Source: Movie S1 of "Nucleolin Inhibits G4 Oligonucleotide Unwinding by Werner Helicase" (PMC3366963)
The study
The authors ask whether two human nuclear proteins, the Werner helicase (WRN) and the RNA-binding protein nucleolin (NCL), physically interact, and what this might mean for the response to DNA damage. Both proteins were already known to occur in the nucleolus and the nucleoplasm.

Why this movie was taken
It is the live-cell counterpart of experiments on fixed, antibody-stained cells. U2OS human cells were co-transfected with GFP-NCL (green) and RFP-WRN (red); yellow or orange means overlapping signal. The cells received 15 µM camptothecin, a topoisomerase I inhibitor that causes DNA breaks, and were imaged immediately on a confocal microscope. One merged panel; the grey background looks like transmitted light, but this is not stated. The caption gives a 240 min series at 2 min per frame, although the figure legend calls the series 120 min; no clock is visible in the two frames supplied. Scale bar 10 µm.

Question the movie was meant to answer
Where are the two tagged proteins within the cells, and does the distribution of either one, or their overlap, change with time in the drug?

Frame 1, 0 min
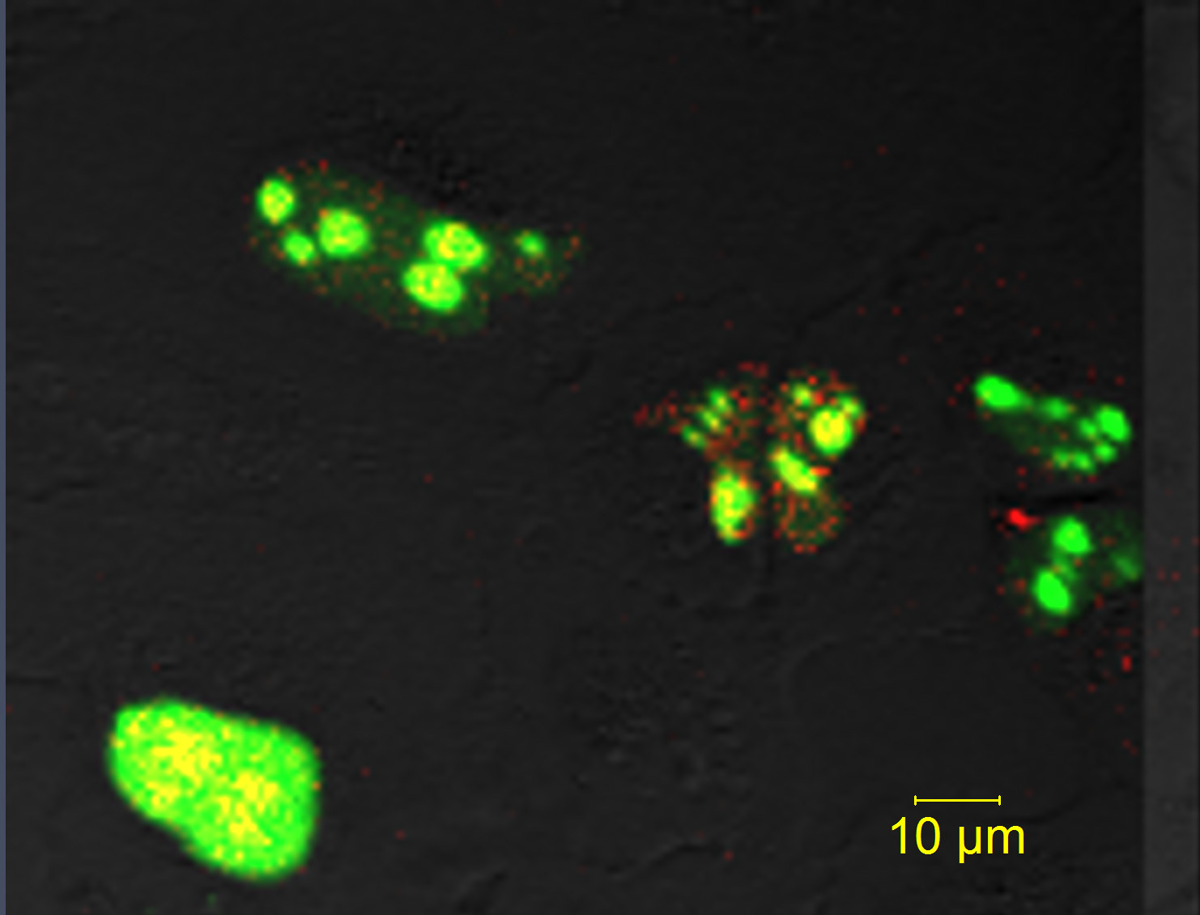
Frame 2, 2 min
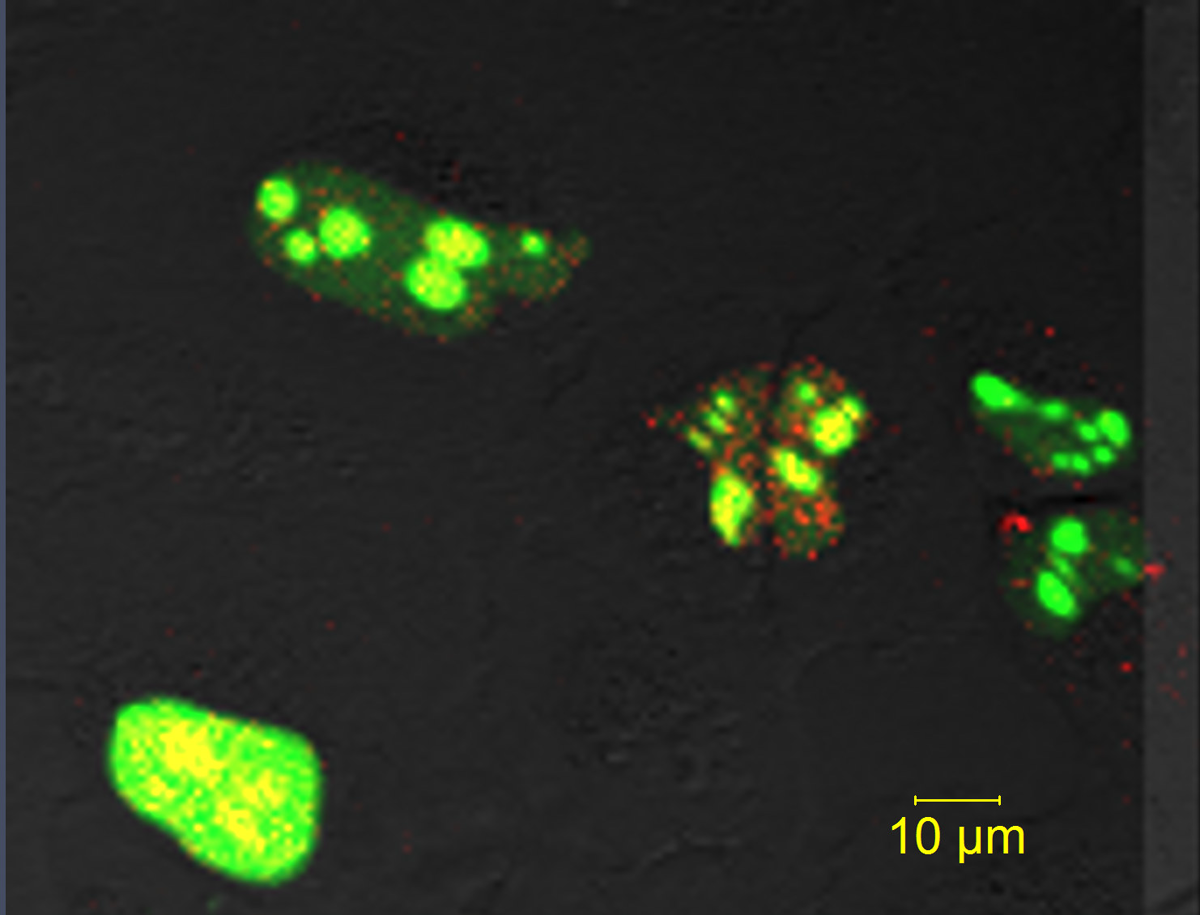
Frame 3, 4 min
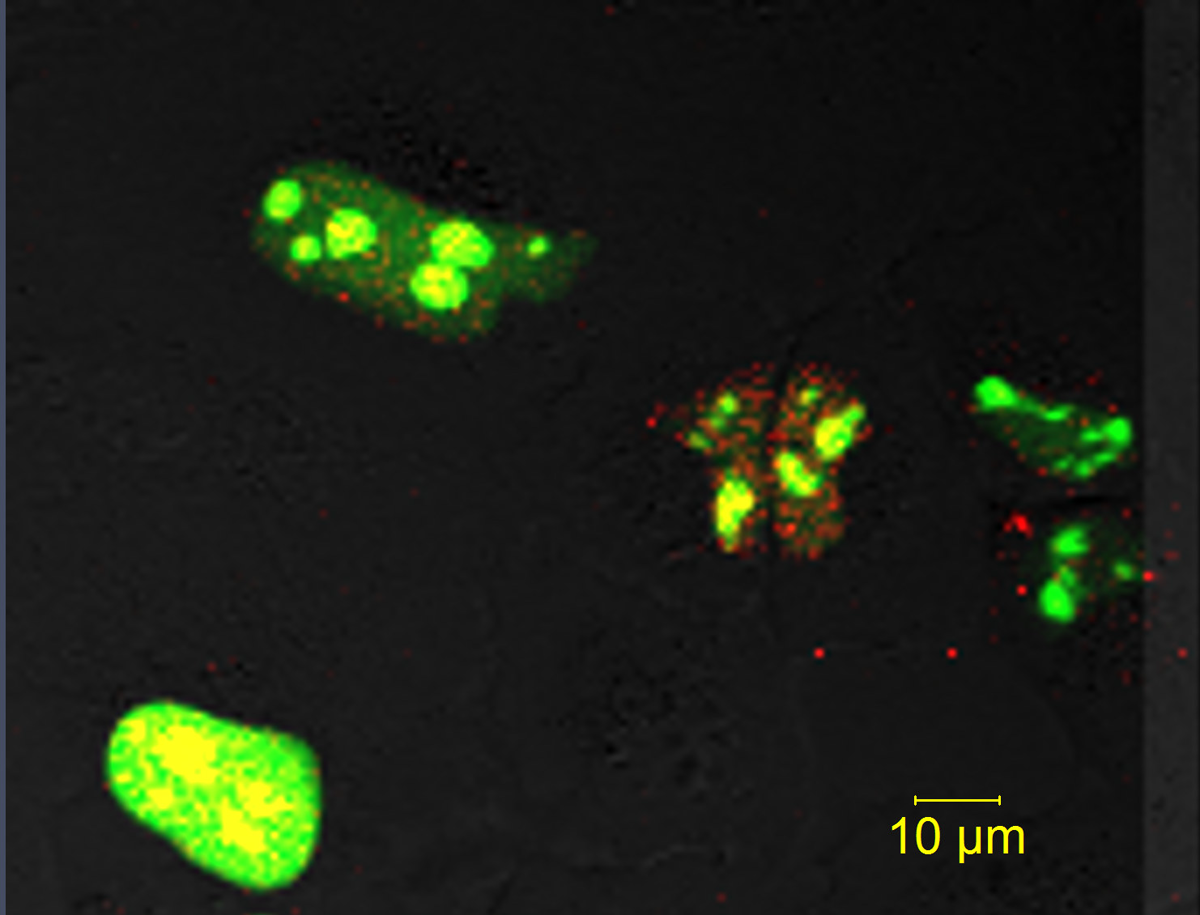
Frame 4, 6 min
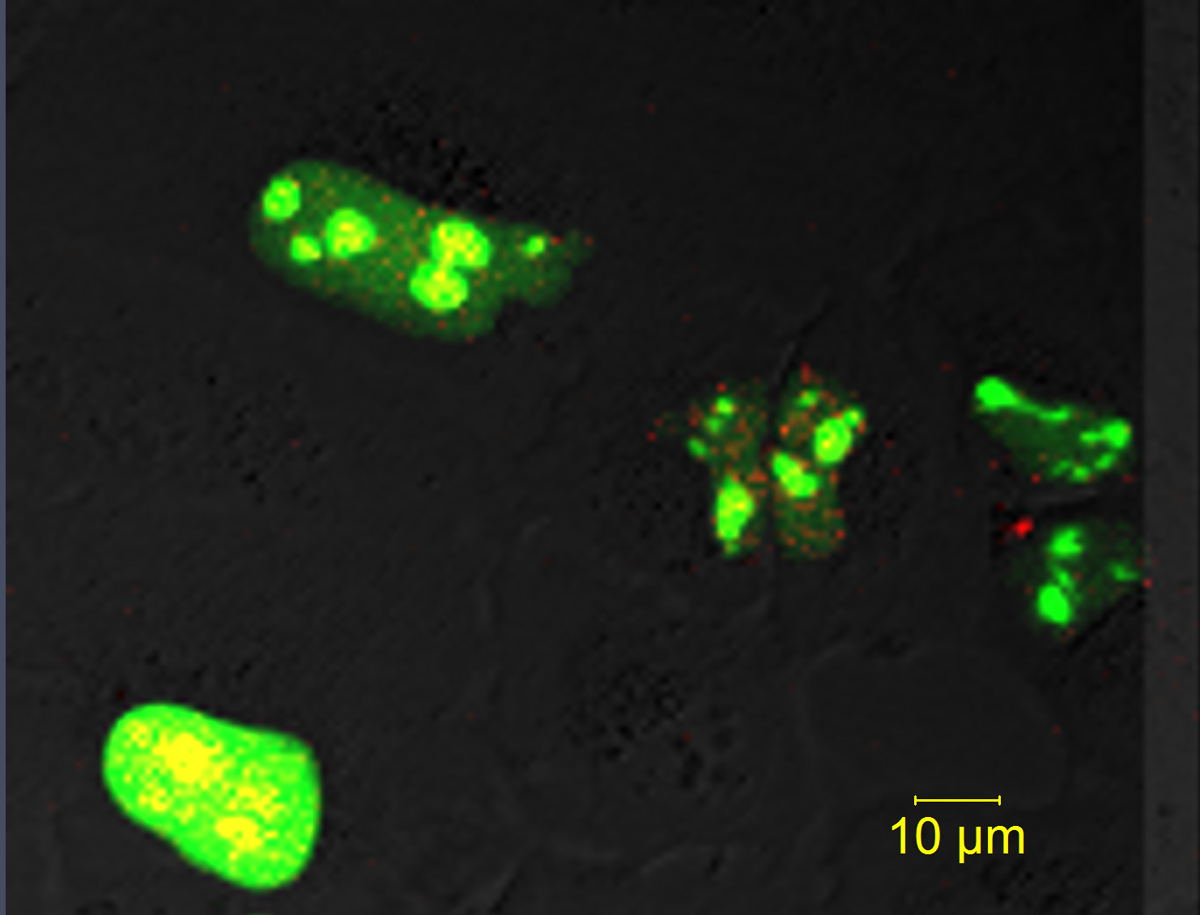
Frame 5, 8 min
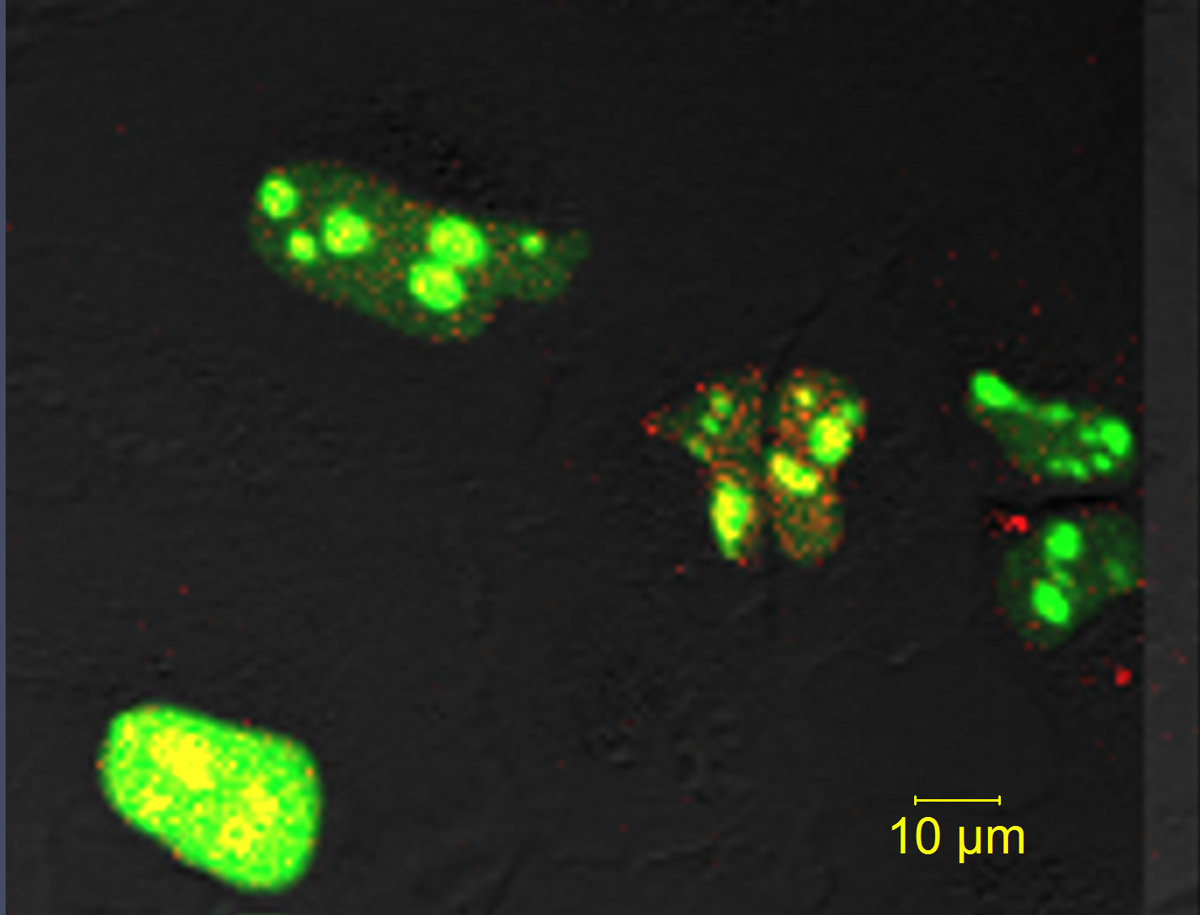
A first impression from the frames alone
Two co-resident nucleolar proteins separate: WRN leaves almost fully while nucleolin only partly redistributes. Overlapping nucleoli at 0 min become nucleolin bodies largely free of WRN by 48-90 min and stay so to 234 min. Nucleoplasmic GFP-NCL roughly doubles and remains raised. Most of the nucleolar overlap is therefore lost, which argues against the two proteins leaving as one fixed complex. A nucleoplasmic subset could still associate. Saturated nucleolar GFP leaves open whether the extra nucleolin was released or newly made.

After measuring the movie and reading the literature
WRN leaves nucleoli; nucleolin mostly stays bright there
In the three nuclei where it could be measured, tagged Werner helicase lost its concentration in the nucleoli within about an hour of camptothecin, while tagged nucleolin stayed bright there and rose about twofold in the rest of the nucleus, as the source paper already states.

What cannot be tested comes first. Nucleolar green is saturated, so the fraction of nucleolin that leaves is unknown. There is no untreated movie, and nothing here measures binding.

Within those limits the observation holds. The field has six nuclei, and WRN loss from nucleoli is measurable in three, the elongated one and both members of the central pair. In all three the red nucleolus-to-nucleoplasm ratio falls, from 6.5, 2.7 and 2.3 to about 1.3, 0.95 and 0.96 by 48-66 min, and stays near there. The residual nucleolar red is about the nucleoplasmic level, so what is lost is enrichment. Total red in these nuclei is roughly conserved over the first hour, so the protein has spread rather than bleached. Nucleolin in the same nucleoli stays bright and clipped. Its nucleoplasmic level rises 1.8-2.2 fold by 48-66 min in five of five unsaturated nuclei.

Several measurements cut the other way. All nuclei enlarge and focus oscillates every 3.5 frames, which may inflate the nucleoplasmic green. Total clipped green keeps rising, and red rises 4-5 fold in the right-hand nuclei, so new synthesis or optical change is likely to contribute. An edge-slope proxy suggests 22-48% lower nucleolar green in the elongated nucleus but little change in the pair. Bleed-through is unlikely, since right-hand nucleoli are saturated in green with almost no red.

The interpretation, that unequal loss argues against one fixed complex leaving, is only partly supported. WRN loss and nucleolin rise run at similar speeds, 16-28 and 21-22 min. If nucleolin is in excess, all WRN could leave bound to a minority of it. Two nuclei with hardly any nucleolar red still gain nucleoplasmic nucleolin, which favours independence, but endogenous WRN is invisible.

None of this is new. The Figure 4 legend, partly drawn from this movie, says most WRN and some nucleolin moved within 30-44 minutes. The Discussion raises joint exit and says the data argue against it. Others found camptothecin-driven WRN exit in U2OS and HeLa cells.

What is left is a caution. Red nucleoplasmic speckles barely persist between frames in the elongated nucleus and only weakly in the pair, although the same test finds early nucleolar red and the lasting red clusters of a neighbouring nucleus. Single-frame foci here are therefore weak evidence, though a red-green correlation above control remains in the pair. The finding is ordinary and scored low.

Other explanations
1. Early nucleolar red is GFP bleed-through. Seen against: right-hand nucleoli are saturated in green yet have red of about 6, and red per green differs between nuclei (pair 1.36, right-hand 0.12-0.14 at 0-8 min). Not fully excluded because of clipping: about 600 grey levels of hidden GFP would be needed in the elongated nucleus; some bleed may remain there, where red/green in nucleoplasm stays at 0.22-0.28. 0.05 as the whole cause.
2. Focal plane or flattening. All nuclei enlarge and focus oscillates. Cannot make red vanish from nucleoli still sharp in green (0.03 for WRN); may be a sizeable part of the NCL rise (0.3).
3. Red bleaching or degradation. Total red is conserved over the first hour in 3 of 3 nuclei; pair right is 15% lower at the end. 0.02 as the cause of the early loss.
4. New GFP-NCL synthesis rather than release. Clipped total green rises throughout (elongated 362k to 683k, right upper 107k to 276k), and red rises 4-5 fold in the right-hand nuclei. Untested; 0.5 as a contributor, mostly late.
5. Joint exit of WRN with a minority of NCL. Not excluded; 0.3.

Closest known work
Nearest: PMC3366963, the source (opened): same movie, same observation, same argument. Left as new: only the measured time courses and the speckle-persistence test.
PMC4924640 (opened at selected passages): live U2OS, YFP-WRN leaves nucleoli by about 60 min in 10 uM camptothecin; translation block does not stop the move. Differs: nucleolin not followed in the passages read.
PMC6624289 (opened at selected passages): HeLa, camptothecin releases WRN from nucleoli independently of PARP1; nucleolin used as a nucleolar marker in untreated cells and discussed as a possible retention hub for WRN. Differs: no paired live time course in the passages read.
PMC7801386 (abstract only): nucleolar WRN depends on HERC2.

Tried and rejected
Bleed-through, bleaching and focus as whole explanations of the WRN loss. Edge slope as a measure of hidden nucleolar GFP: disagreed between nuclei, so no NCL loss fraction is claimed. Tracking merged neighbouring nucleoli (E3/E4 in a check, E4/E5), which are counted once. A check returned nothing; the end of a check stopped early and was redone in a check. Speckle persistence: nucleoplasmic red frame-to-frame r about 0 in the elongated nucleus and 0.04-0.11 in the pair, green 0.57-0.85. Positive control for that test: it detects early nucleolar red (r 0.39) and lasting red clusters in the right lower nucleus (r 0.29-0.36), against 0.02-0.03 in the late elongated nucleus. Against a pure-noise reading: red-green correlation exceeds its shifted control, 0.15-0.27 against 0.03-0.10 in the pair and 0.04-0.11 against -0.01 to 0.09 in the elongated nucleus; these could be real association, leftover structure or bleed-through.

